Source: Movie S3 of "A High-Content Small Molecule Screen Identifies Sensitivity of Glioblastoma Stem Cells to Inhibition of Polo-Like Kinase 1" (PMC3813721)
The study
The authors use live-cell imaging to compare how human glioblastoma-derived neural stem (GNS) cells and genetically normal human foetal neural stem (NS) cells respond to a library of 160 small-molecule kinase inhibitors, both grown as adherent monolayers on laminin in serum-free medium with EGF and FGF-2.

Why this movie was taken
It is one of four companion movies (S2 to S5) showing NS cells (CB660) and GNS cells (G7), each with DMSO (solvent control) or the kinase inhibitor J101 (JNJ-10198409, sold as a PDGF receptor inhibitor). This one shows CB660. The caption is shared with Movie S2 ("DMSO and J101, respectively"), so from the order this should be the J101 movie, but no label in the frames confirms it. The library was screened at 100 nM; the dose for this movie is not stated. Single panel, greyscale phase contrast, no fluorescent marker. The screen was imaged hourly on an Incucyte system; the interval here is not stated. No clock or scale bar.

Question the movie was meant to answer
How do normal neural stem cells grow, divide and look over time in the presence of J101?

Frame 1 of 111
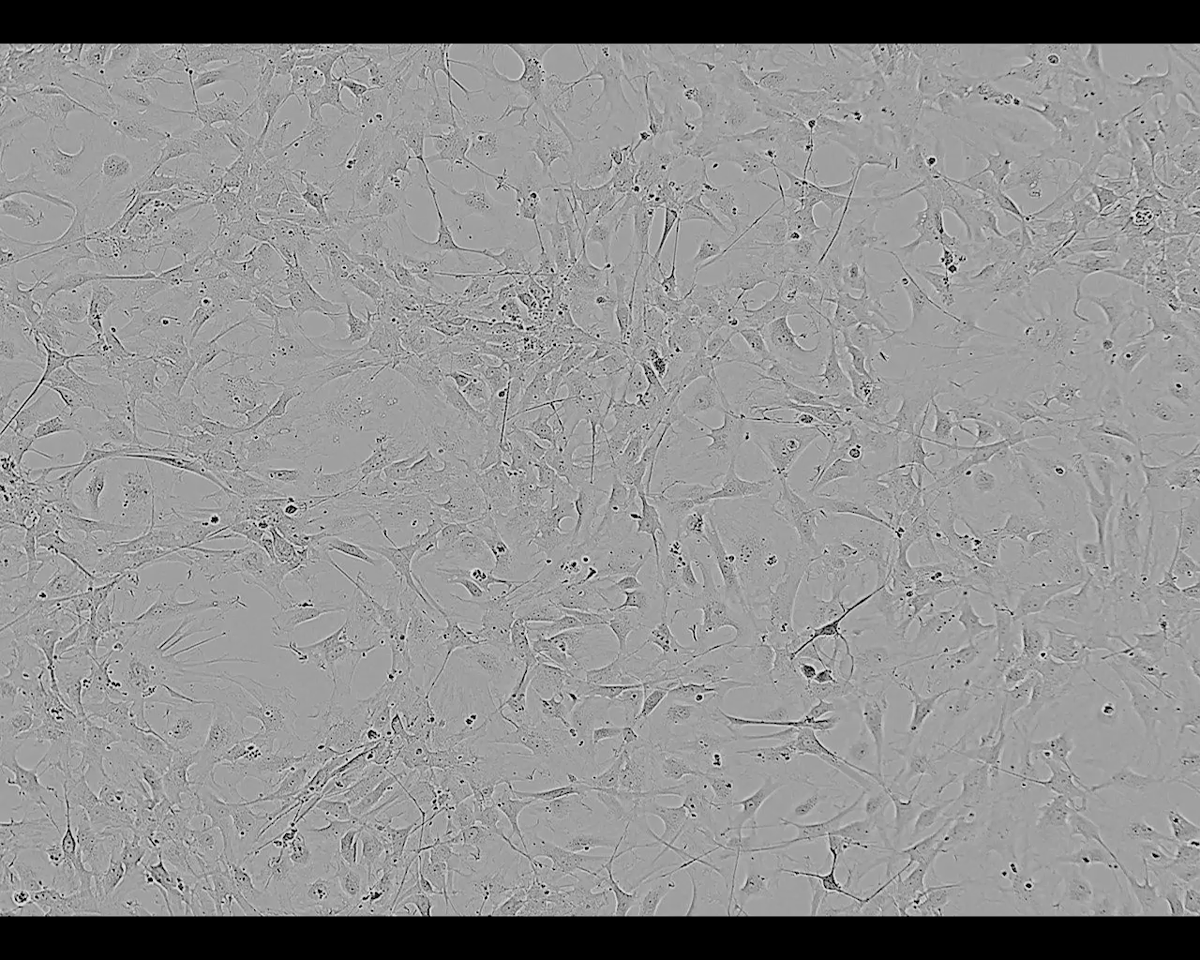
The system is a monolayer of human foetal neural stem cells, held on laminin by integrin adhesions. EGF and FGF-2 signal through receptor tyrosine kinases to keep such cells cycling and undifferentiated; in standard culture they are typically elongated, radial glia-like and motile. To divide, an adherent cell partly withdraws its adhesions, rounds up, segregates its chromosomes and respreads as two daughters. J101, presumably the compound here, targets the PDGF receptor. Because EGF and FGF-2 are supplied, losing PDGF signalling alone might cost these cells little, whereas off-target inhibition of a mitotic kinase would probably make rounded cells accumulate and then die.

The culture begins well attached and fairly dense, with crowded streams of overlapping cells separated by sparser areas. Its shapes are mixed: slender bipolar cells and cells with long, thin processes lie among broad, flat cells whose nuclei and nucleoli are visible. The flattening could reflect ample space, early differentiation, stress or drug already acting; one frame cannot separate these. Few cells look convincingly rounded for mitosis, so there is no obvious mitotic pile-up. Compact, phase-dense clusters are scattered over the layer, probably dead-cell fragments, some perhaps engulfed, suggesting that some death preceded filming.

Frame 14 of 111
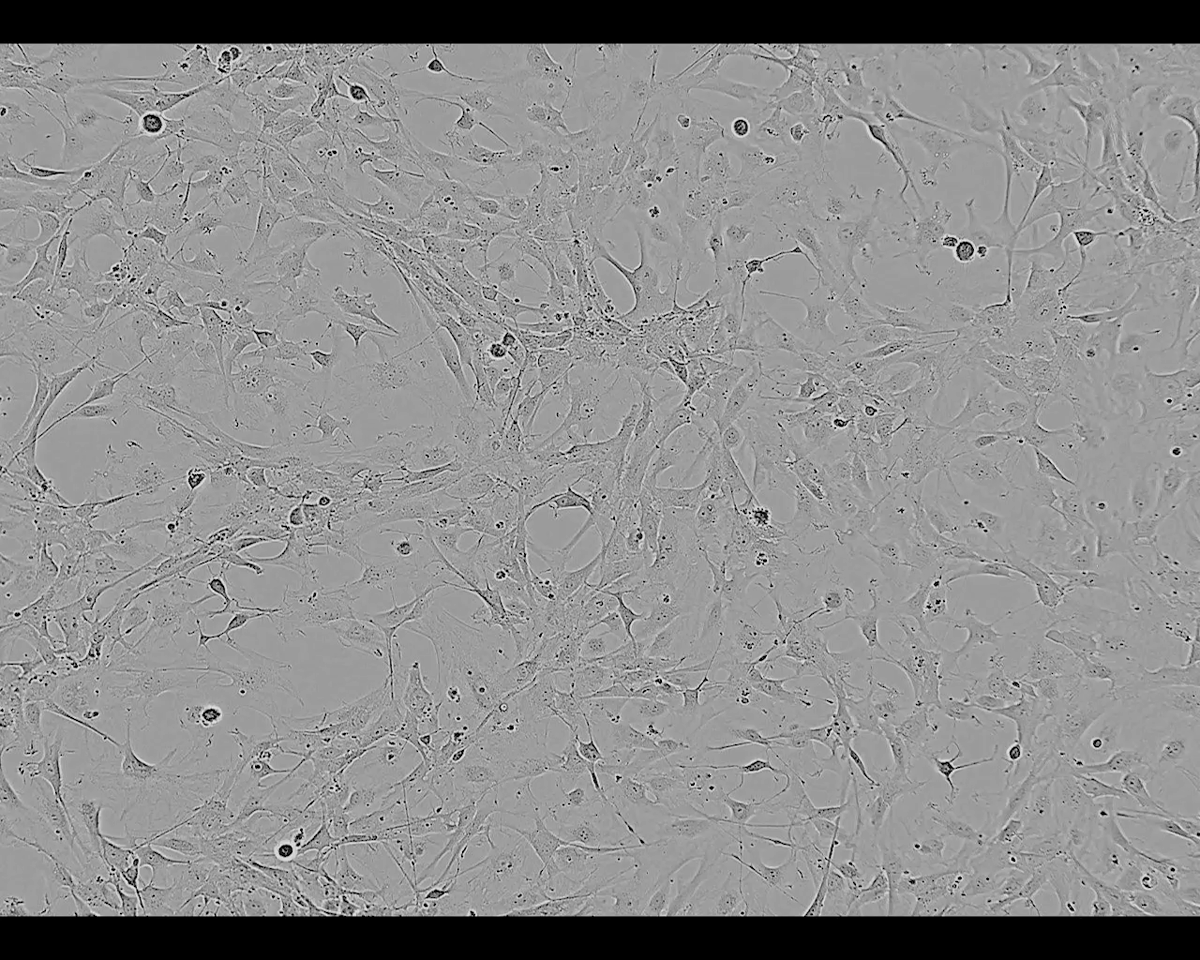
More NS cells are now rounding up. Refractile spheres number no more than three through frame 12 and jump to about thirteen by frame 14, in a layer that is otherwise still spread; the companion NS movie, probably the DMSO control, has about two at this point. Two spheres, one in the sparse upper area and one in the lower-left clearing, are round at both 12 and 14, but each exposure is held for two or three frames, so this is one imaging interval and shows no delay. In the central stream, two touching rounded bodies stand at 14 where no sphere stood at 12, fitting a quick division or two cells rounding together. The sudden rise, in single cells within a spread layer, would fit cells stalling as each reaches mitosis, perhaps through inhibition of a mitotic kinase. A burst of ordinary mitoses or death-related rounding remains possible, since chromosomes are not visible.

At least one cell probably dies: near the centre, it blebs heavily at frame 12 and is a compact remnant by frame 14, which suggests apoptosis. Interphase cells stay attached and motile, gathering into new streams, so adhesion and migration broadly persist.

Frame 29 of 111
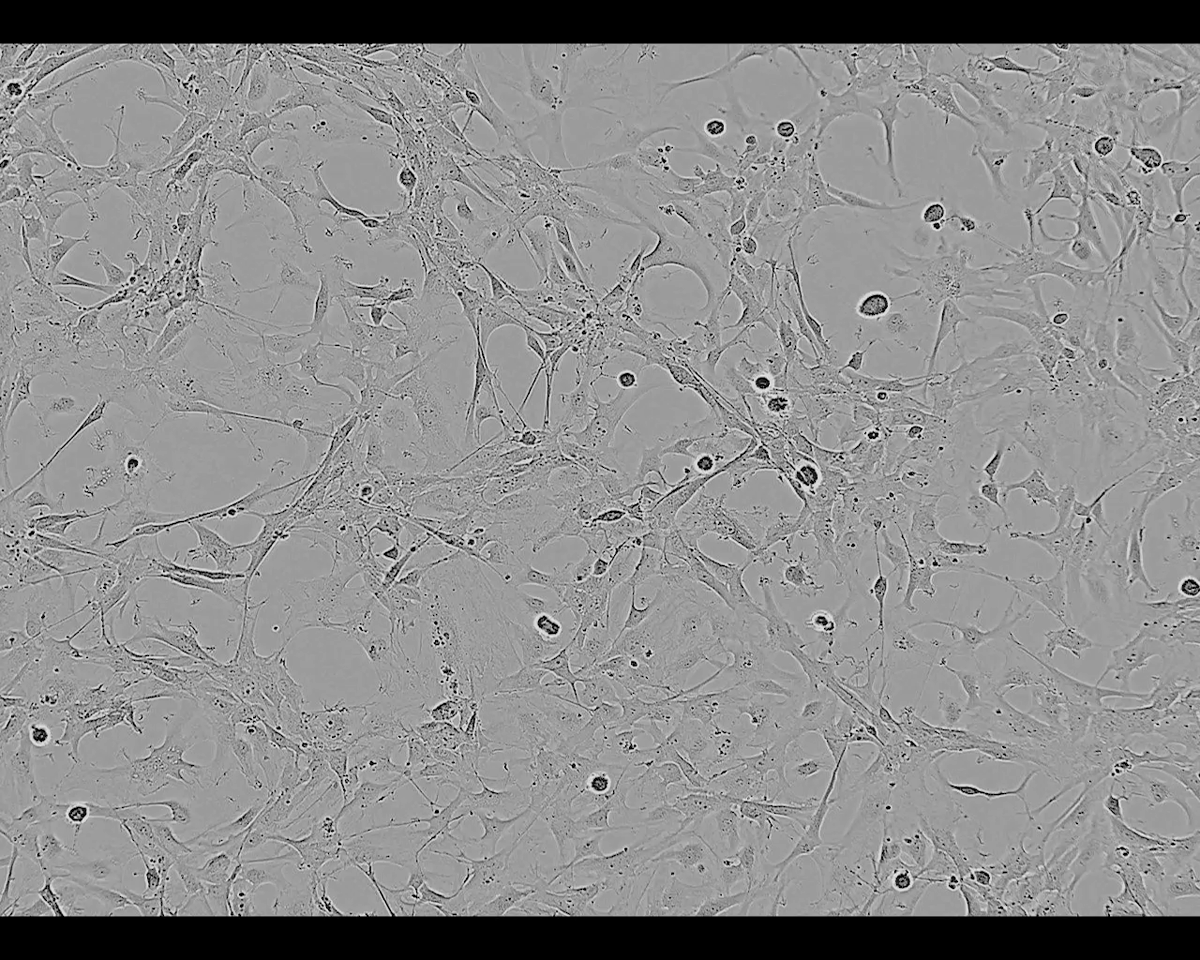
More NS cells are entering the rounded state, about 22 at frame 29 against 13 at frame 14 and about 8 in the companion NS movie at the same point. In the gap below the central stream, a cell that has rounded by frame 19 carries a dark central bar at 21, probably a metaphase plate, and two equal spheres touch there by 25. One remains by 27 and is two-lobed by 29. This could be a division or a second cell rounding alongside, so how long one cell stayed round is uncertain. In the central stream, a sphere present from 19 to 23 becomes a compact cluster of small lobes by 25, either fragmenting or blebbing.

The two spheres in the sparse upper area look shrunken or fragmented by frame 19, suggesting that rounding can end in death, although a granular spread neighbour beside one of them could be part of a recovering cell. Division does succeed, because a cell round at frame 19 is replaced by a close pair at frame 21, probably daughters. A partial mitotic delay, perhaps from off-target kinase inhibition, would fit the rising count, but faster entry or rounding unrelated to mitosis would too. Some rounded cells are unusually large, possibly from earlier failed cytokinesis.

Spread cells still migrate, drawing into narrower cords around widening gaps, and the layer gains no obvious density.

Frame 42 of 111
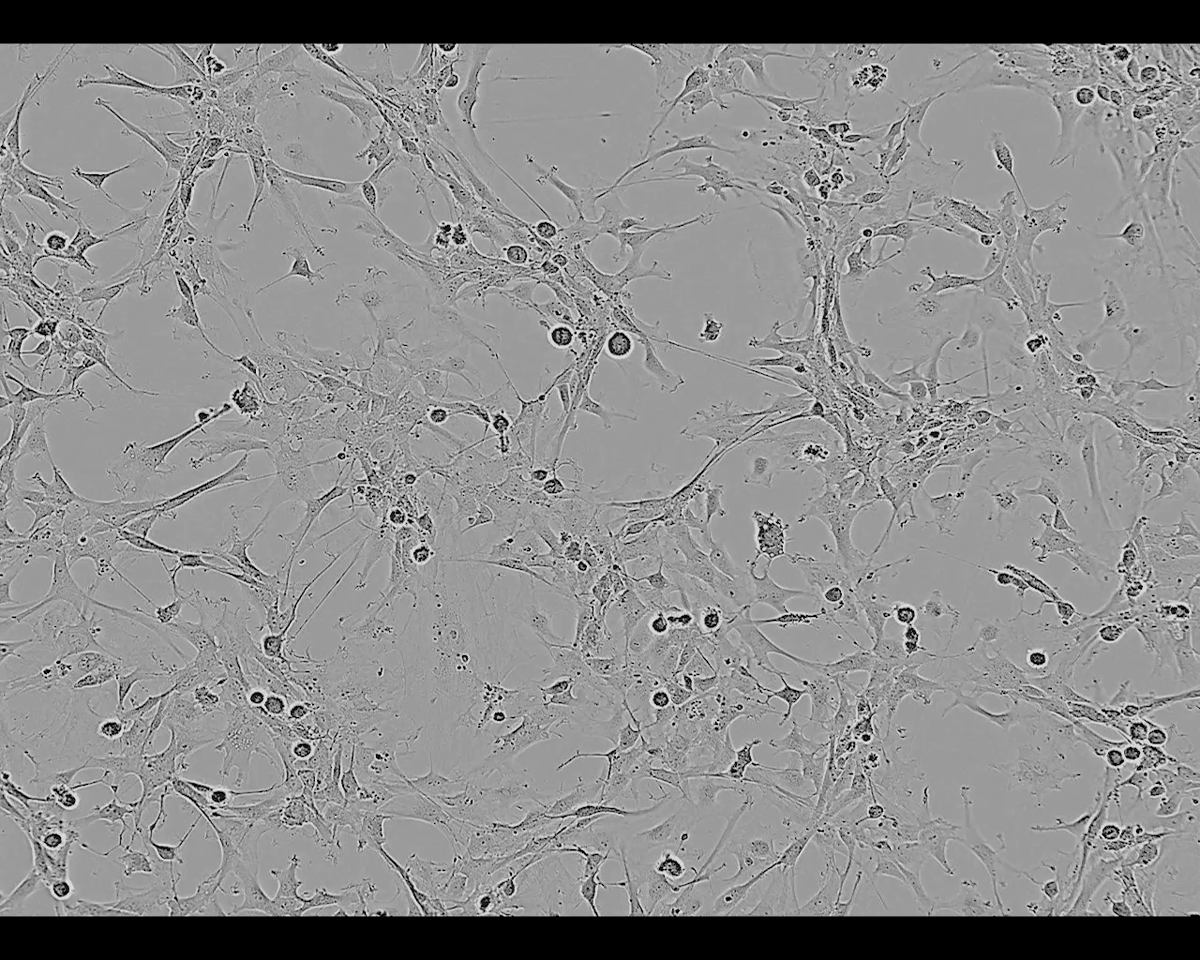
Rounded NS cells keep accumulating, from about 22 at frame 29 to about 43 at frame 42, against about 17 in the companion NS movie, yet some clearly finish division. By frame 31, two cells round at frame 29, a large one in the central stream and a smaller one in the gap to its upper left, have each been replaced by a close pair, probably daughters. The knobbly cell in the stream becomes two lobed bodies by 31, and two smooth, small rounded cells lie in their place by 34, so a blebbing division fits better than death.

The very large cell in the upper clearing stays round from 29 to 36. By frame 38 three similar rounded bodies stand in its place, and by 40 at least two small cells are spreading there beside a compact body. This is most likely a delayed, multipolar cleavage of a polyploid cell, which would share its chromosomes unevenly, though spindle poles are not visible. Mitosis therefore seems prolonged and error-prone in some cells rather than blocked.

Lobed clusters below the central stream may be dying or strongly blebbing cells, and a granular, spiky cell there slowly contracts without detaching. Spread cells pull into a taut cord beside a widening clearing, so contractility and adhesion persist, but divisions are not visibly filling the layer.

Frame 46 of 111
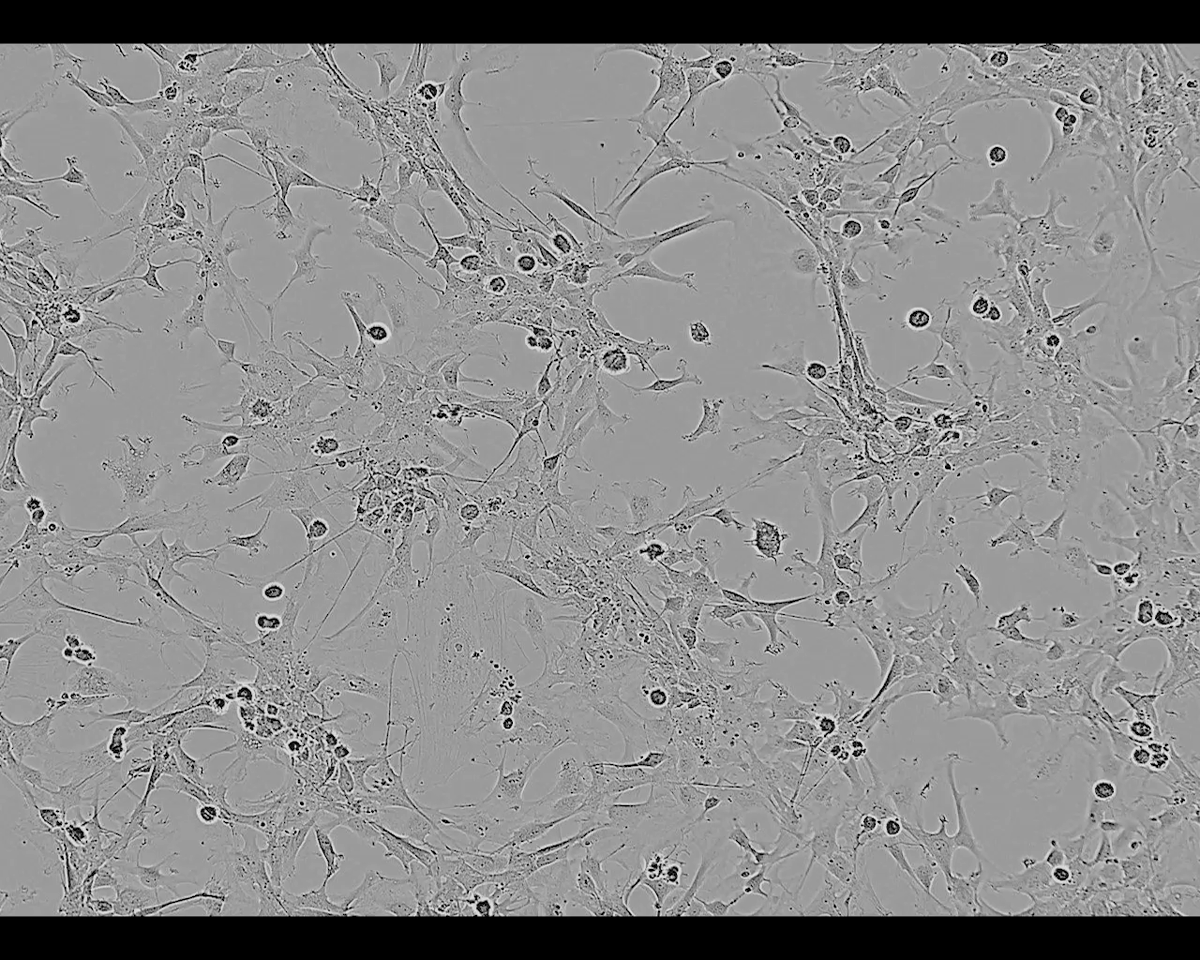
The NS cells are passing through the rounded state and dividing, not simply piling up in it. In the lower-left area, one newly rounded cell carries a dark central bar at frame 44, probably a metaphase plate seen edge-on, and is two-lobed by frame 46, as expected when its cleavage furrow constricts. A nearby round cell gives way to a close pair, probably daughters, over the same span, and the smaller of the two large spheres beside the central clearing also seems to become a pair.

So at least some spindles align chromosomes, and cytokinesis can follow within one imaging interval. Even so, about 50 cells are round at 44 to 46, against roughly 15 to 25 in the companion NS movie, so more cells are entering this state, or staying in it, than in the probable control. Delay may affect a subset: the larger sphere beside that clearing and another cell below the central stream stay round throughout. A third lower-left cell lengthens into a knobbly body, either late cleavage or blebbing.

The spiky, contracted cell stays attached, while spread cells keep rearranging and small dark cells gather into a compact clump, perhaps mixing recent daughters with dying cells.

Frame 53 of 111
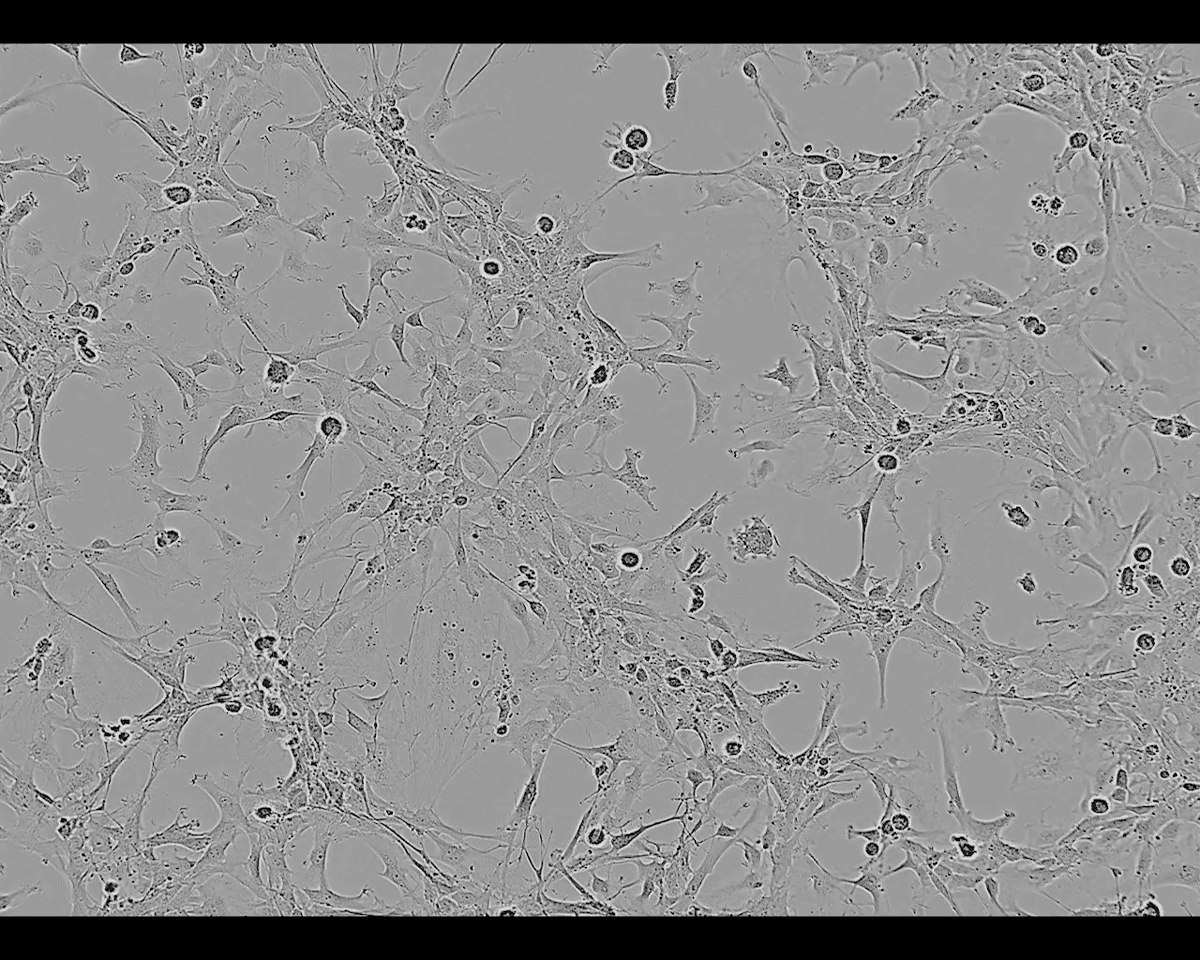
The NS cells leave the rounded state by different routes, and not all of them are divisions. Inside the right-hand clearing, a cell that is still spread at frame 49 is a sphere by frame 51 and a single elongated, knobbly body by 53; the small spiky cell near it is a neighbour that was already there at 51. This could be late cleavage or a reversible rounding, and no daughter pair is seen yet.

The large sphere beside the central clearing, round throughout my last note, has collapsed by 49 into a dark body surrounded by small granules, is a ragged, blebbing cluster at 51 and is compact by 53. Death by apoptosis after a long time round fits best, although violent mitotic blebbing could look similar. One sphere at the lower right stays round over the whole interval. Nearby, several rounded cells turn into multi-lobed clusters by frame 49, consistent with blebbing death or vigorous post-mitotic blebbing.

The granular, spiky cell is flattening again, so its contraction was at least partly reversible. Two large cells newly rounded in the upper clearing show that entry into rounding continues, while the cords keep rearranging without filling the gaps.

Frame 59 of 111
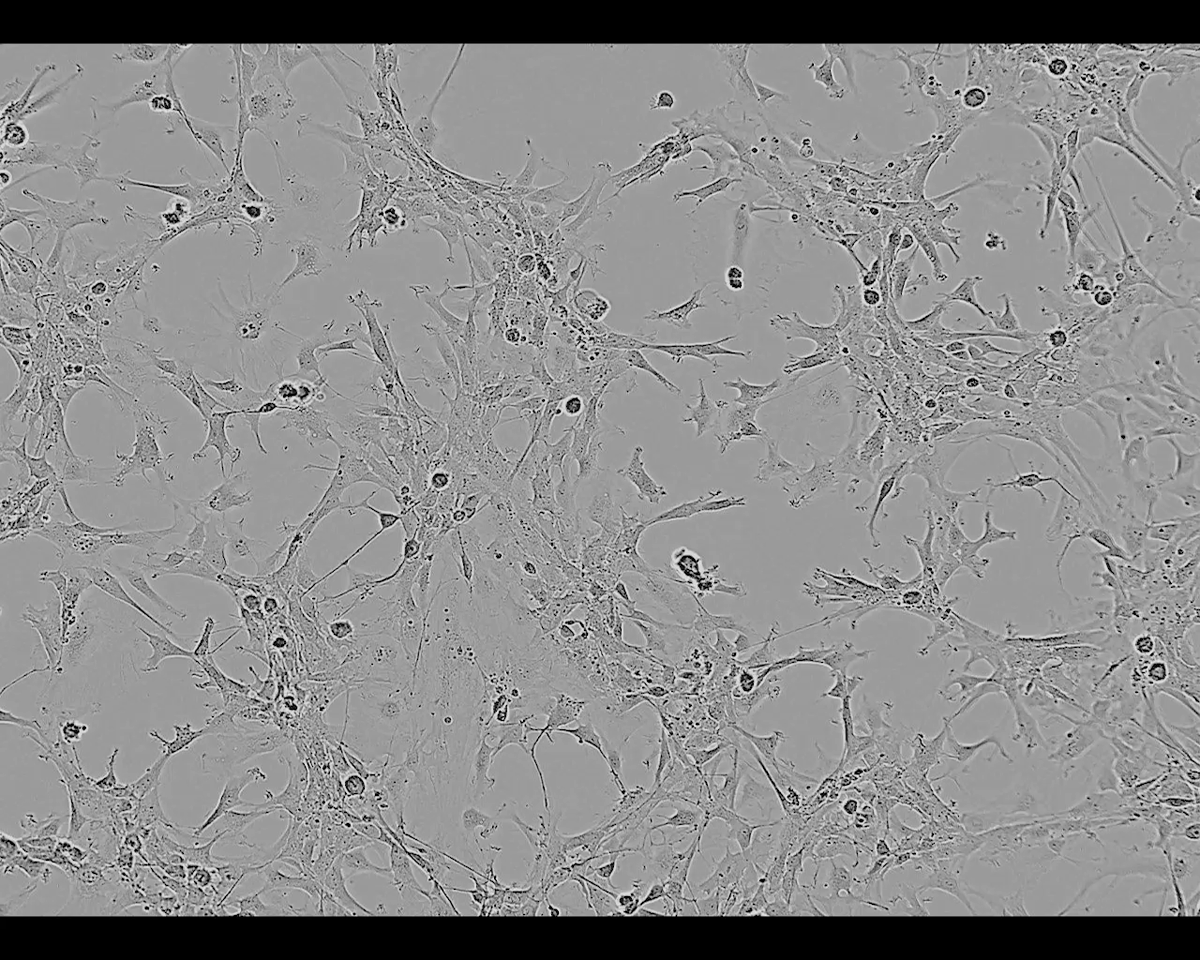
Rounded NS cells now leave the state faster than others enter it, falling from about 43 at frame 53 to about 22 at 59, so a general mitotic block is not being sustained. Quick divisions contribute: a cell spread in the upper clearing at frame 55 is round by 57 and a tight two-lobed pair by 59, so rounding and cleavage took at most two imaging intervals. At the star-shaped hub on the right, a pair present at frame 55 flattens back into the cord by 59, and the spiky cells in the clearing above it spread and appear to rejoin their neighbours.

Other exits are less orderly. One lower-right cell, probably the sphere noted earlier, gains lobes at 55, is a cluster of three or four bodies by 57 and leaves two uneven dark bodies by 59. Late multipolar cleavage, once the spindle checkpoint gives way, and death would both fit. The sphere beneath the right-hand bridge also disappears after frame 57, but its daughters cannot be identified.

The two large upper cells respread. The granular, spiky cell contracts sharply again, suggesting renewed actomyosin contraction, although mitotic entry or early death is possible. Gaps persist, so spreading and migration reshape the layer without obvious net growth.

